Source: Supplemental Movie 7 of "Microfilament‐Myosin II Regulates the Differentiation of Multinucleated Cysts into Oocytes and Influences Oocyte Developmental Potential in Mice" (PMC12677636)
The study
The authors digest fetal mouse (ICR) ovaries into single-cell suspensions and culture whole ovaries to follow multinucleated cysts, large germ-line cells with 2–4 nuclei. They test what actin filaments (microfilaments) and myosin II do in these cells, using drugs and siRNA.

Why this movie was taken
It is the jasplakinolide (Jas, an actin-stabilising drug) part of a live-imaging set; companion movies show control medium and cytochalasin B, which depolymerises actin. The cells are isolated multinucleated cysts, chosen because they were in the process of expelling a portion of the cell. The on-screen label reads "Jas E17.5 4min" (E17.5 = embryonic day 17.5). It does not change between the first and last frames, so "4min" is not a running clock; it may be the duration, but this is not stated. Single panel, apparently transmitted light, with no fluorescent marker described. Red arrows in the first frame are not explained. Jas dose for this movie, frame interval and scale are not given.

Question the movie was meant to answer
Does stabilising actin change the shape of these cells and of the portion being expelled over time, and if so how?

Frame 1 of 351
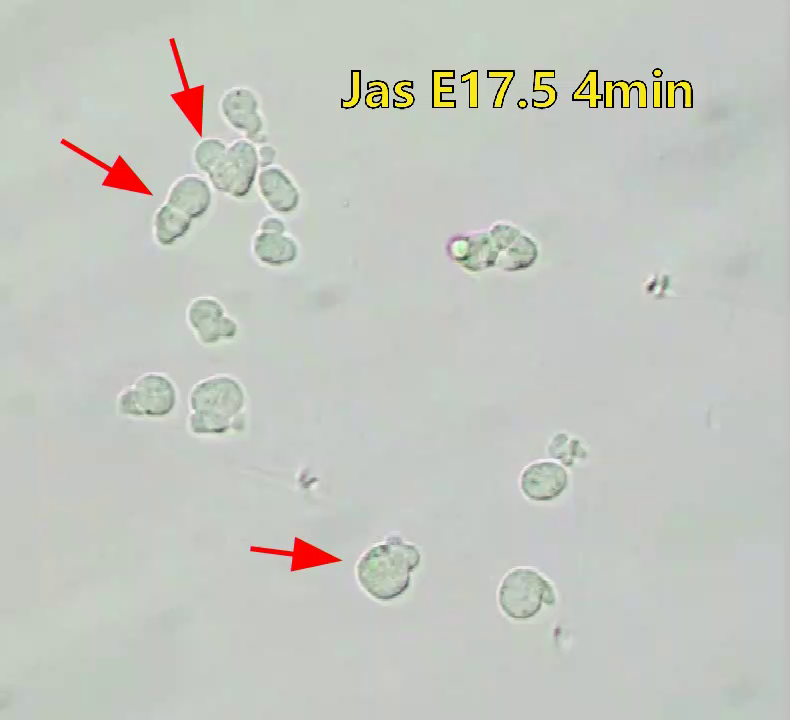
These are germ-line cells freed from fetal mouse ovaries about two days before birth, when germ cells that grew as interconnected cysts are becoming individual oocytes. Each selected cell is a multinucleated cyst caught while expelling part of itself. Under the plasma membrane lies a cortex of actin filaments that myosin II pulls on; in other cells, local contraction of this cortex pinches a neck, while a weakened patch lets cytoplasm bulge out. Both depend on filaments continually assembling and disassembling. Jasplakinolide binds and stabilises filaments and promotes their assembly, so it tests whether the cell needs actin turnover, or merely actin, to shape and separate the expelled portion. It could freeze the neck or, if myosin keeps pulling on a stiffer cortex, distort it.

At the start, most cells are in unequal partnerships: a large rounded body carries one or more smaller lobes, set off by a cleft. The arrowed cells range from two nearly equal lobes joined at a waist to a big body with small buds on one side. Their smooth, sharp outlines suggest largely intact membranes. Without a membrane or nuclear marker, I can't tell whether cytoplasm is continuous across each cleft, and some pairs may simply be separate cells adhering after digestion.

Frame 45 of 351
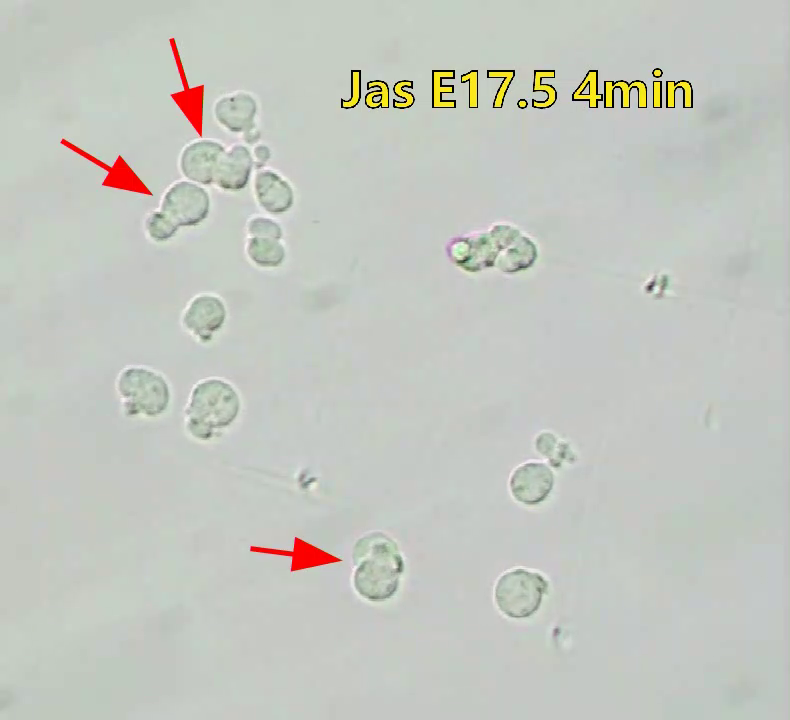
The cells are still actively reshaping, and contents appear to be squeezed from one lobe into another rather than locked in place. In the uppermost arrowed cell, the small lobe swells steadily while its partner shrinks. In its neighbour, the upper lobe rounds up as the lower one dwindles to a small, narrow-necked knob. An unarrowed cyst beside them does the same: its smooth bud nearly doubles in outline area while its larger body loses about a fifth. These reciprocal changes suggest that cytoplasm is continuous across at least these three waists, making mere adhesion of separate cells less likely there, though tilting could exaggerate the effect. The third arrowed cell pushes out a broad, pale lobe, mostly in the middle of the interval, while its main body becomes smaller.

Probably myosin II is still raising pressure, driving cytoplasm toward the weaker cortex; the pale lobe resembles a bleb. Elsewhere, side lobes shrink against bodies that round up, so flow isn't always outward. Early jasplakinolide exposure evidently hasn't frozen the cortex, but drug timing is unknown and no lobe has clearly detached.

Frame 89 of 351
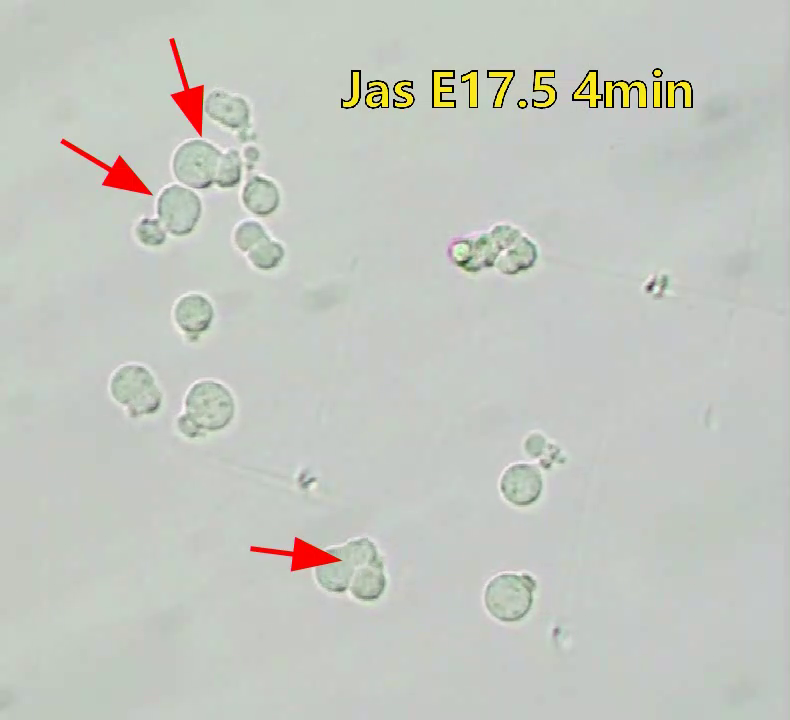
Contraction in one part of the cyst still seems to drive cytoplasm into another part, now with more lopsided results. In the uppermost arrowed cell, one lobe enlarges smoothly while its partner shrinks to a small, crumpled remnant. Its neighbour's small lobe keeps its size but sits on a much narrower neck; the two parts still touch, so separation isn't shown. The third arrowed cell bulges last and fastest: a pale fringe continuous with its earlier outgrowth spreads along the flank, then balloons within about ten frames while the main body becomes smaller. The weak zone in its cortex has probably widened, although a second weak site is possible.

The unarrowed two-lobed cell keeps filling its bud from its body until the lobes are nearly equal. Equal tension would do the reverse and empty the smaller lobe, so the rough, shrinking body is probably under higher tension. The smooth swelling lobes beside rough, shrinking ones suggest that stabilised actin is gathered where the cell contracts, leaving the opposite cortex thin, but no actin marker shows this. A control is needed to credit the drug with causing these changes.

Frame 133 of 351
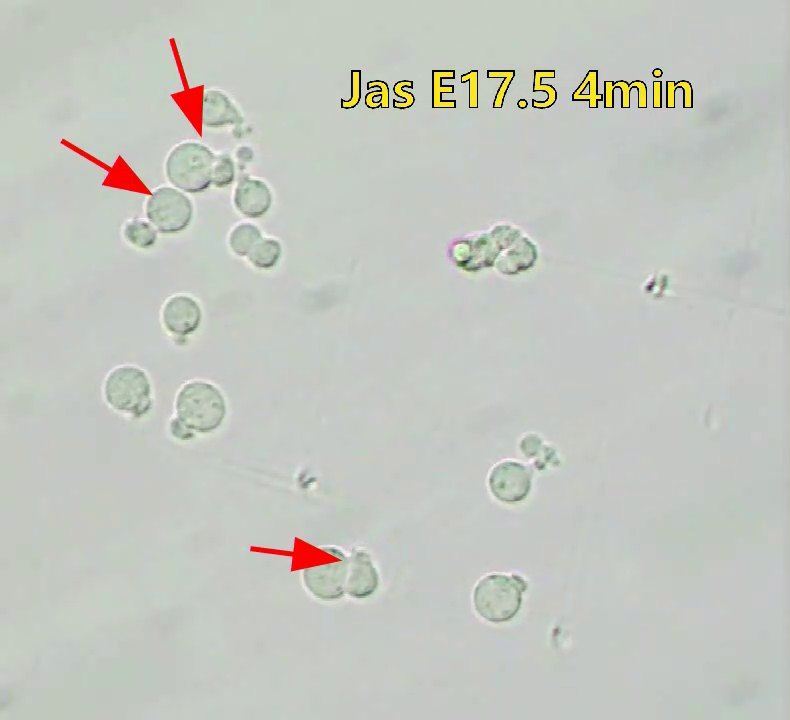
The cysts are resolving into a simpler state: one smooth, nearly spherical lobe holds most of the contents beside a small, compacted remnant. The third arrowed cell shows this best. Its upper lobe gradually shrinks away and leaves a tapered tip on the right-hand lobe, while the pale lobe that bulged from its flank rounds up into the largest part. That outgrowth now looks less like a transient bleb and more like the new main body, so "body" and "expelled portion" can apparently swap.

The uppermost arrowed cell's remnant keeps shrinking, and its neighbour's oval body becomes round beside a dense knob still touching it. Persistent contraction of actin gathered around the remnants would probably produce this, with little recovery because stabilised filaments can't readily be redistributed. Localised cell damage could also crumple them.

The unarrowed two-lobed cell deepens its cleft while both lobes stay similar in size, so constriction can proceed without one lobe emptying. No clear detachment follows.

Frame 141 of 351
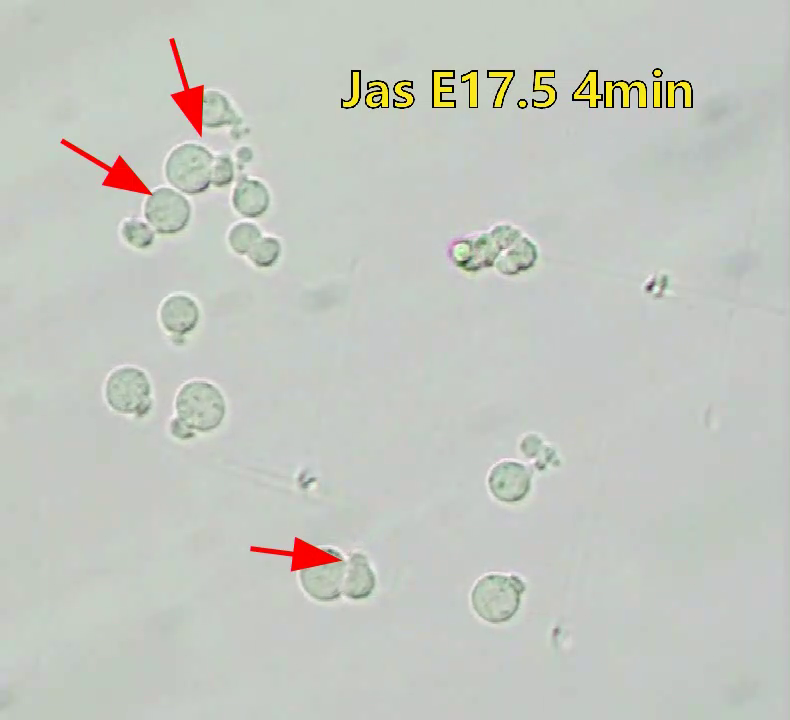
The cysts largely hold the lopsided shapes they had reached: smooth, round bodies still sit beside small, compact remnants, and the two upper arrowed cells shift slightly without their lobes clearly exchanging more volume. This interval is short, so it can't show whether contraction has stalled or is merely slow.

The third arrowed cell still seems to be remodelling modestly. The tapered tip of its right-hand lobe shortens into a blunter knob, while the large left-hand lobe stays smooth and round. Probably the cortex at the tip is still contracting and drawing the remains of the older lobe together, although a slight tilt could contribute. The unarrowed two-lobed cell keeps its cleft and similar lobes, so a furrow-like shape can persist without visibly progressing to separation. Stabilised actin might hold such a neck in place, but this brief pause alone doesn't show that the drug is responsible.

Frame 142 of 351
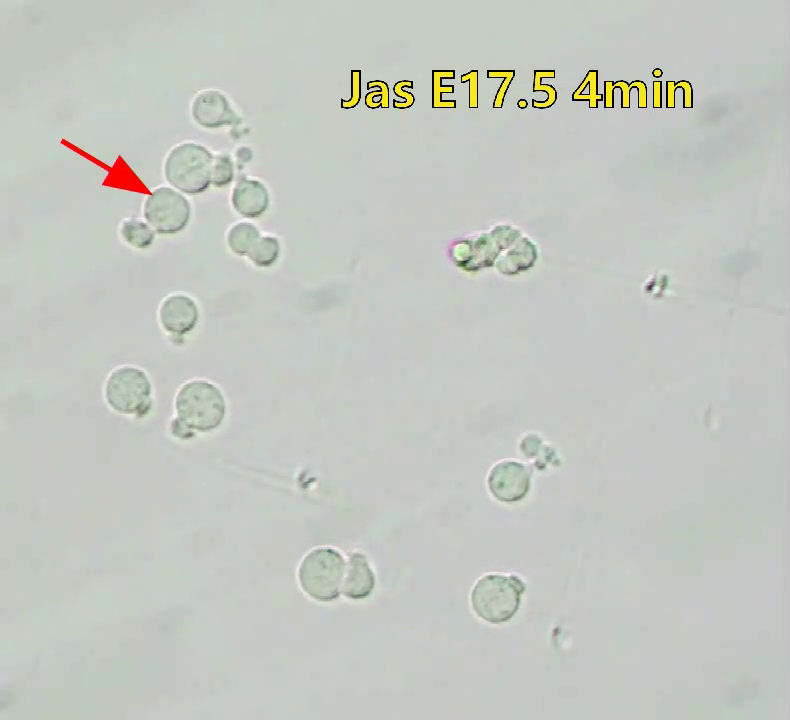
The cysts did not visibly change over this single-frame step: each smooth, rounded body keeps its small, compact remnant, and the unarrowed two-lobed cell keeps its cleft. Cortical contraction and cytoplasmic flow are too slow to show over one frame, so this says nothing about whether they have stopped.

Two of the arrow overlays have gone, giving a clearer view of the cells beneath. The third cell's large lobe is smooth and nearly spherical, meeting the smaller, tapered lobe along a distinct cleft. That supports the earlier reading that the former outgrowth has become the main body, its rounded shape fitting fairly even surface tension under internal pressure. The tapered partner is probably still held out of round by uneven cortical contraction. The cleft doesn't reveal whether a cytoplasmic bridge remains, and the lobes still touch, so separation isn't shown.

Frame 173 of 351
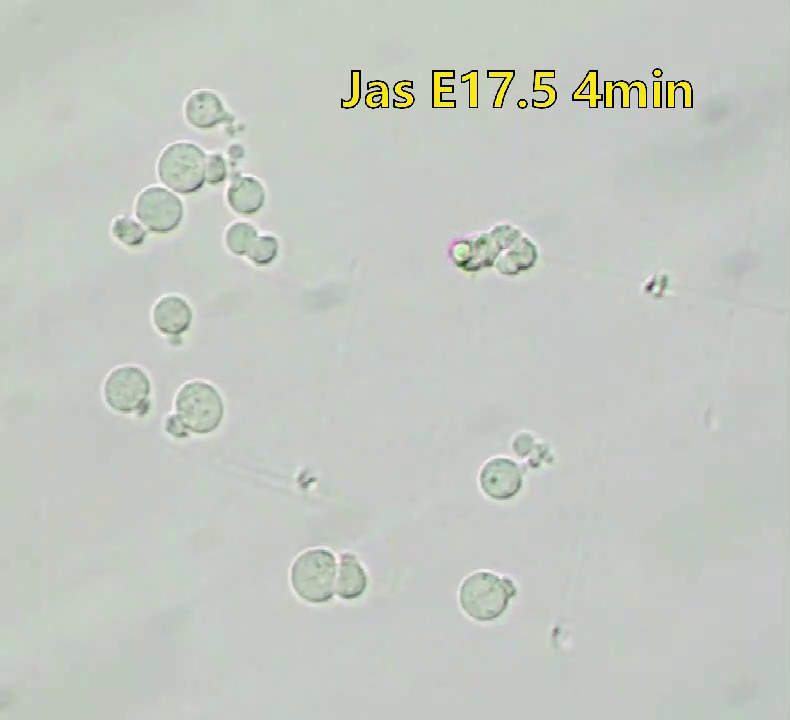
Most cysts have settled into their lopsided form, but the small cyst above the arrowed pair is still rounding up. Its body, drawn out toward its fragments at the start, becomes a sphere joined to them by a tapering stalk, so cortical contraction or surface tension is still pulling its contents into one compartment. Elsewhere reshaping is much slower than before. The uppermost arrowed cell's remnant shrinks slightly, its neighbour's remnant neither refills nor shrinks, and the unarrowed two-lobed cell keeps its cleft and similar lobes. In the third arrowed cell, the smaller lobe looks slightly blunter against its large partner, at most a modest continuation of its earlier contraction.

Several cysts drift or turn slightly, but their bodies and remnants stay together, so the parts remain attached by adhesion or a surviving bridge, and none is seen to separate. Probably contraction is running down as actin becomes compacted in the remnants, and stabilised filaments can't easily be recycled to rebuild an active cortex. Pressures balancing between lobes, sealing necks or failing cells could also explain the slowing, so it isn't proof of a drug-locked cortex.

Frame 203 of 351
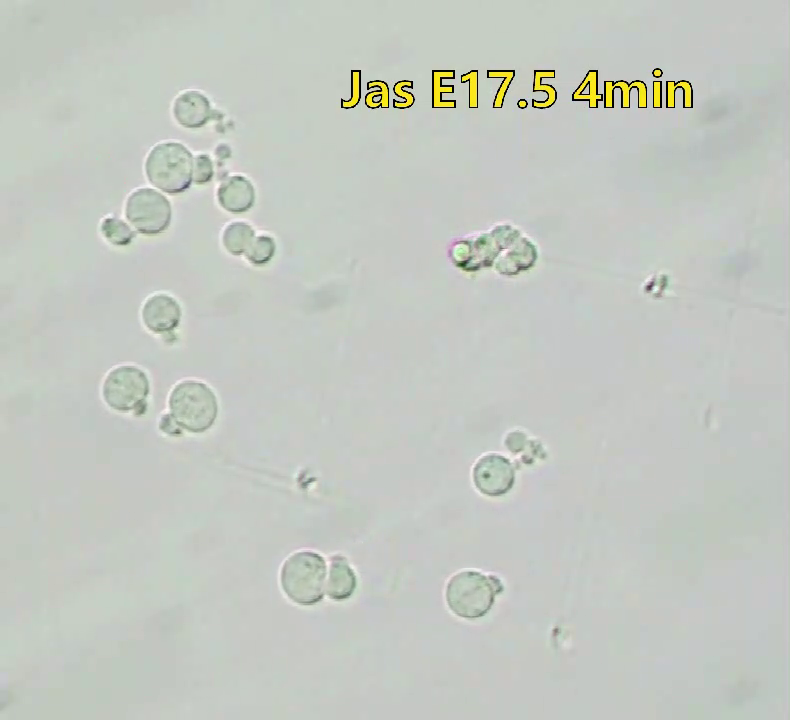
Reshaping is now slow but has not stopped. The uppermost arrowed cell's remnant narrows further against its round body, while its neighbour's remnant neither refills nor shrinks, and the unarrowed two-lobed cell keeps its cleft. The slow loss on one side suggests that some contraction, or a small pressure difference, persists in that cyst.

The small cyst above the arrowed pair also continues its rounding: its tapered base draws in so that a rounder body meets its fragments through a narrower stalk. Local contraction or surface tension could do this, or a slight turn. Either way, the stalk doesn't visibly break.

Most cysts drift the same way while the clumped cells stay put, which suggests a gentle current carrying loosely held cells rather than crawling. Part of this drift comes in one abrupt step early in the interval, probably a gap in the recording. A shared current would carry separate parts too, so travelling together is weak evidence for attachment. Persistent rounding fits continued surface tension, but can't tell stabilised actin from exhausted contraction or failing cells.

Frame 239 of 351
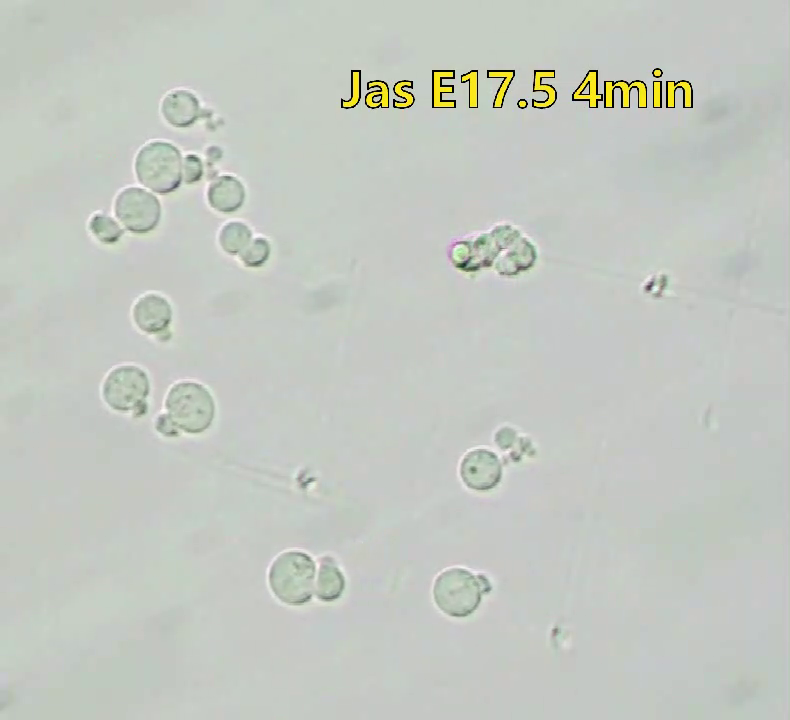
The plateau persists: the cysts show no convincing new transfer of contents, and no neck visibly closes or breaks. The rounded bodies keep their size, the compact remnants stay dense, and the third arrowed cell still has its small lobe pressed against the large one. The unarrowed two-lobed cell only turns slightly, with its cleft kept.

The cells' movements are more informative. Most cysts drift steadily the same way, but the two-lobed cell lags well behind its upper neighbours, and one lower cyst barely moves, so some probably stick to the dish. Each body and its remnant nevertheless travel or stay together. This partly restores the attachment argument I had weakened, since neighbours respond differently to the same current, but it can't distinguish surface adhesion from a cytoplasmic bridge.

Sharp, round outlines suggest that the membranes still hold and surface tension persists. That fits a contracted, stabilised cortex that no longer remodels, though balanced pressures or failing cells remain possible.

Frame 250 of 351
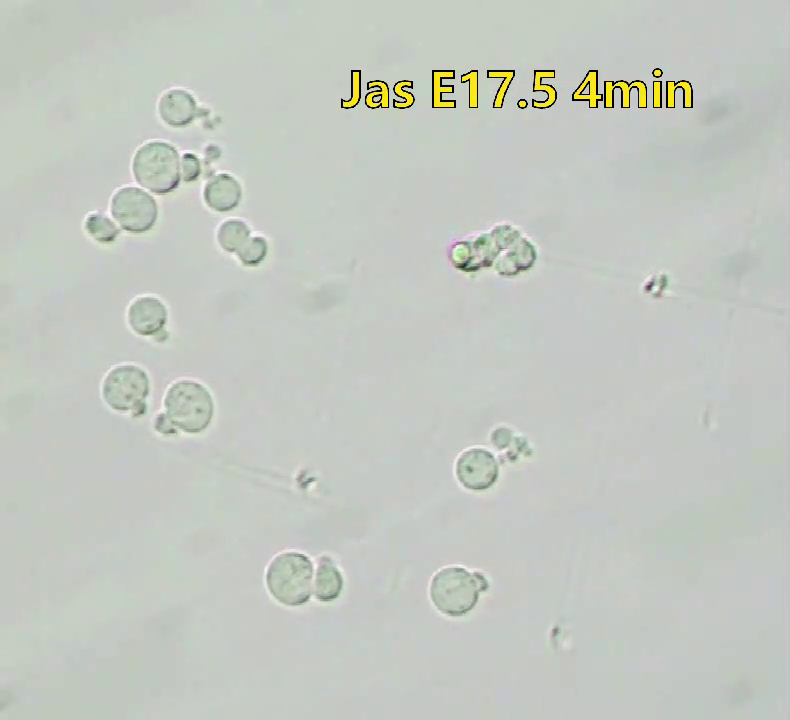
The cysts did not visibly remodel over this short interval. Each rounded body keeps its size and its dense remnant, the third arrowed cell still presses its small lobe against the large one, and the unarrowed two-lobed cell keeps its cleft. No lobe swells, empties or comes free, and the blebbing and cytoplasmic flow seen early on don't return.

What motion there is looks passive. Most cysts drift slightly the same way with their remnants, while one in the lower pair stays put, presumably stuck to the dish. The small cyst above that pair moves a little more than its bud, so it turns slightly about it, which shows that body and bud need not move as a rigid unit. The steady shapes remain compatible with a stabilised cortex, but over so few frames they don't distinguish it from balanced pressures or failing cells.

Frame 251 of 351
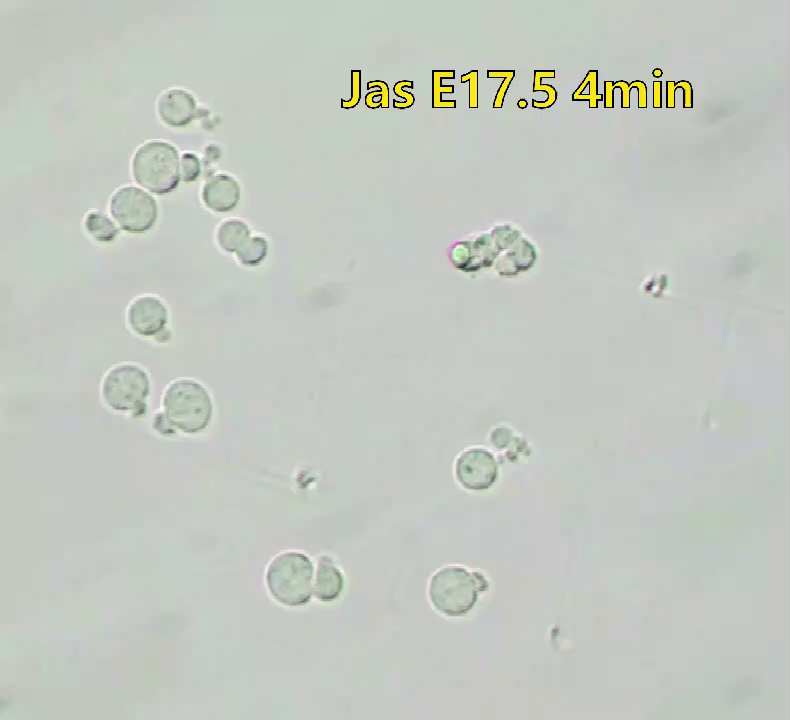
The cysts did not visibly remodel over this single-frame step: no lobe swells or empties, no neck narrows or breaks, and the unarrowed two-lobed cell keeps its cleft. The only differences are tiny displacements. In the lower pair, one cyst shifts slightly together with its remnant while its neighbour stays put, which fits the earlier picture of passive drift with some cells stuck to the dish.

Cortical contraction and cytoplasmic flow would be too slow to show in one frame even if they continued, so this step neither strengthens nor weakens the case for a cortex locked by stabilised actin. It shows only that nothing abrupt, such as a fast bleb, membrane rupture or a remnant snapping free, happened at this moment.

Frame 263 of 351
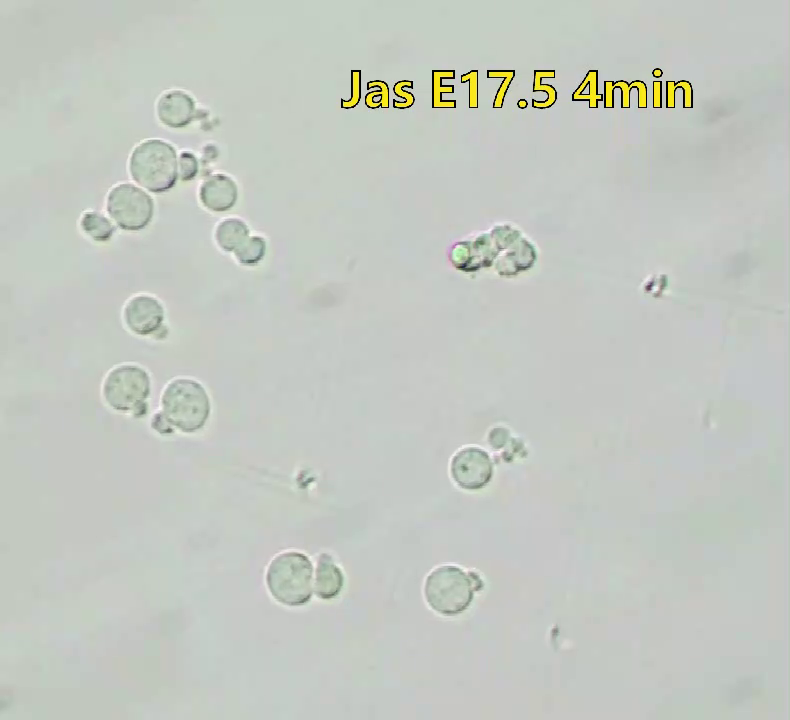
The cysts still show no visible remodelling: rounded bodies keep their size, dense remnants neither refill nor shrink, and the unarrowed two-lobed cell keeps both its cleft and its similar lobes. The third arrowed cell is a useful test, because it hardly moves and doesn't turn, so little drift can mask a change. Its large lobe stays round and its small lobe stays pressed against it, so any remaining contraction or flow across that cleft is too small to see over so few frames.

Bodies and remnants still drift largely together, again compatible with adhesion or a surviving bridge. Cells that pause here after drifting earlier, like the third arrowed cell, are probably held only lightly by the dish. Even where a cyst drifts beside a stationary neighbour, no remnant comes free. The steady shapes remain compatible with a compacted cortex of stabilised actin that can't be rebuilt, but balanced pressures or failing cells would look the same.

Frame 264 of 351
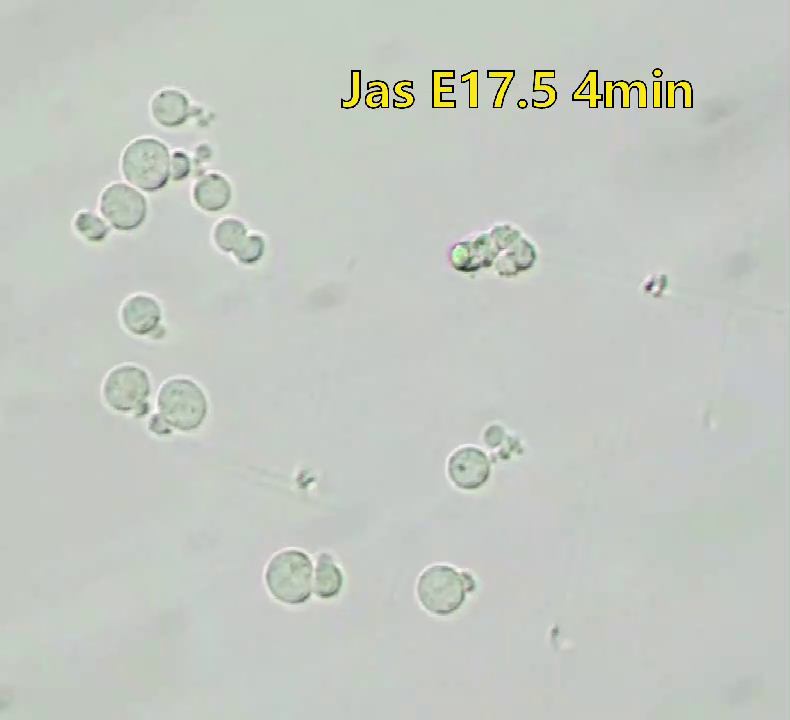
The cysts did not visibly remodel, but they were displaced unusually far for a single-frame step. The upper arrowed cells and their neighbours, along with the lower right cyst, shift together by about an eighth to a seventh of a cell diameter. The unarrowed two-lobed cell and the third arrowed cell barely move, and the left cyst of the lower pair stays put. This is too abrupt and too shared for crawling. Smaller shared steps occurred at frames 89 and 176, the same number of frames apart, so this is probably a join between recordings with some time missing, rather than a surge of the current.

The bodies keep their size across the gap, the clefts persist, and the dense remnants travel with their bodies. The right cyst of the lower pair even carries its remnant closer to its stationary neighbour without losing it. No lobe came free in the unrecorded time, which modestly favours adhesion or a surviving bridge over loose contact, but says little about how strong the necks are or whether stabilised actin holds them.

